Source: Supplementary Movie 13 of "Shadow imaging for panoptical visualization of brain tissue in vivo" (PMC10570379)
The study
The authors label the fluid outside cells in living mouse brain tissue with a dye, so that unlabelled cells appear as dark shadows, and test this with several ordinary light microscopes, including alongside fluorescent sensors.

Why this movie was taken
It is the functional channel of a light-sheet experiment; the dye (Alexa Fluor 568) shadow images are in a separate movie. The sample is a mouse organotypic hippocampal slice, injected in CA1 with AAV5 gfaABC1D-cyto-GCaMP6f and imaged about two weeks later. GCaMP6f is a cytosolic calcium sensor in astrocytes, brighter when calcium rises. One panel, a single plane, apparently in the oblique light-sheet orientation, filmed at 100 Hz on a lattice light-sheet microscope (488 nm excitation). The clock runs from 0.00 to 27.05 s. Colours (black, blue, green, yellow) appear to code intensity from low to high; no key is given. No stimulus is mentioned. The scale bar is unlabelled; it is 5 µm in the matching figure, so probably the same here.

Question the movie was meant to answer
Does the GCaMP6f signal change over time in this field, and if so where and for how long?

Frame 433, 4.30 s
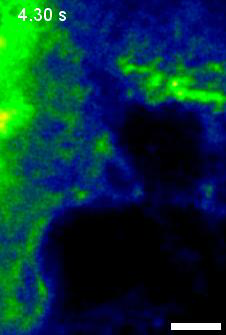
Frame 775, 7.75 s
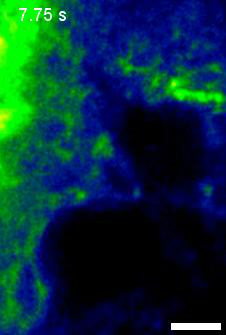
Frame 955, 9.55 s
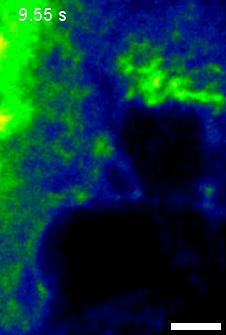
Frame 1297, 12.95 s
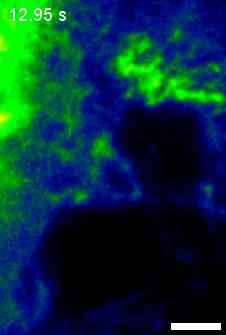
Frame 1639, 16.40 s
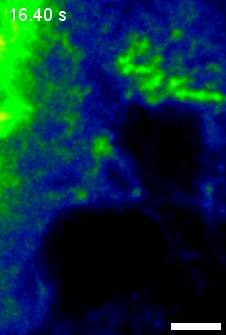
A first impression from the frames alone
A strand flashes twice in the same place with fast kinetics, perhaps in a cleft between two cell bodies. Seen: a strand 2-2.5 µm long lights within about 0.1 s and fades over about 1 s, at 2.25 s and again at 15.85 s. It is nearly invisible in between. It sits where a very faint diagonal line seems to divide the large profile, so that profile may be two adjacent cells. Inference: an astrocyte sheet in that cleft has its own events, independent of the main process. The speed also allows an off-target neuronal or other fine process, because a promoter is not perfectly selective.

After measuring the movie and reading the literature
A tiny strand flashes twice, unusually fast
In one brain-slice movie made to show calcium signals in astrocytes, a very dim strand under 2 µm long, at the edge of an unlabelled cell body, lights up within about a tenth of a second and fades over about a second, twice in the same place; whether it belongs to an astrocyte or to a stray-labelled nerve cell cannot be told.

The cell that owns this strand is not identified, and no test available here can identify it. What is seen is real. A faint oblique strand about 1.7 µm long at the upper right edge of the large unlabelled profile lights at 2.25 s and again at 15.85 s. The 2 flashes share a footprint (r=0.92) and stand 18-19 standard deviations above the strand's own noise. Of 8 fast local rises found by an unsupervised scan, they rank first and third. Drift is at most 0.05 px, and the one corrupted frame falls 0.45 s before the second flash only.

Both flashes rise in 0.10 s, the sampling limit, with over 80% of the rise in one 50 ms step; only 21-25% remains a second after the peak. The 6 other detections rise in 0.20-1.35 s, and the 5 that can be scored are still at 85% or more after a second. The strand is therefore the fastest event in this field. The margin is not decisive: the bright triangular structure, probably astrocyte, brightens in 0.20 s at 26.1 s.

GCaMP6f in hippocampal boutons behaves much like the flashes, with rise under 40 ms and decay about 280 ms, although the strand's 1 s tail is slower. The promoter can leak into neurons, shown with another capsid and delivery route. On the other side, the vector is meant for astrocytes, small local events are usual in astrocytes of such slices, and fast focal ones are described. Outside the flashes the strand also correlates weakly with the nearby triangle and neck (r=0.21-0.24), which may be shared noise. I put a neuronal process at 48% and an astrocyte sheet at 45%.

The cleft is plausible but not shown. The shadow stack was recorded afterwards. On Fig. 3h the strand maps to the shoulder of the bright soma where a greyer profile begins. In 4 reslices of Movie 14, accurate to about 1 µm, it lies at or just inside the soma edge, and none shows a dark line through it. It may lie on one soma.

The paper plots two other places and does not report the strand. No other movie carries this sensor; a similar scan found glutamate transients in Movie 11. The result is one strand with 2 flashes: a new case of a known kind, and a caution against naming a cell from its promoter alone.

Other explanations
(1) Fast microdomain in a fine astrocyte lamella on the soma surface, about 45%. For: astrocyte vector; labelled neuropil within about 2 µm; the 0.20 s rise in the triangle; a weak residual correlation of the strand with triangle (r=0.24) and neck (r=0.21) outside the flashes, 0.10 with the main process (no significance test, and shared noise or compression could cause it); small astrocyte events are common (PMC7170846) and small fast focal ones are described (PMC5908897). Against: 2 of 2 strand flashes are faster in rise and decay than the other detections; median astrocyte event 4 s at 2 Hz in PMC7170846. (2) Another weakly labelled cell or debris, about 4%; no positive evidence. (3) Artefact, about 3%: against it, no drift, small whole-field change, same footprint twice, exponential decay. LOCATION: a cleft between two cells is plausible, not shown. By panel coordinates on Fig. 3h the strand falls on the upper-right shoulder of the bright soma where a greyer profile begins. Oblique reslices of Movie 14 (r=0.81-0.82; 4 of 4 solutions differ, error about 1 µm) put it at or just inside the soma edge, with a resolved dark line through it in 0 of 4. This counts against a resolved cleft, within that error. INDEPENDENCE from the main process holds for the 2 flashes only.

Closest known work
Nearest, opened: PMC7170846, spontaneous local calcium events in astrocyte nodes in organotypic slices, median 0.72 µm² and 4 s at 2 Hz, shorter at 8 Hz. Same: size class, tissue, astrocyte sensor. Differs: slow sampling; no rise near 0.1 s in the passages read. PMC6477507 (opened): synaptophysin-GCaMP6f boutons in cultured hippocampal neurons. Same: kinetics class. Differs: intended neuronal, evoked, culture. PMC10654773 (opened): 29% NeuN+ labelled cells with PHP.eB GfaABC1D-Cre in a reporter line. Same: promoter. Differs: capsid, route, Cre. PMC5908897 (opened): protocol paper citing small, fast focal astrocyte transients. PMC3639581 and PMC4429056: could not be opened. Left as new: only this one strand, 2 flashes, location and rise at 50 ms sampling; not a new kind of event.

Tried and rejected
My first draft said astrocyte signals in this field rise in 0.75-1.4 s and gave the neuronal reading 60%. Measuring all 8 detections found a 0.20 s rise in the triangle, so that claim was withdrawn and the probability lowered. Corrupted frame 1541 as cause: rejected. Drift or whole-field brightening: rejected. The first whole-field scan was swamped by the corrupted frame and was repeated with it replaced. Spread along the faint diagonal: none seen at 50 ms. Overlay on the shadow stack: too coarse (about 1 µm) to decide the cleft. ΔF/F not computed: display is colour-mapped and black-clipped.

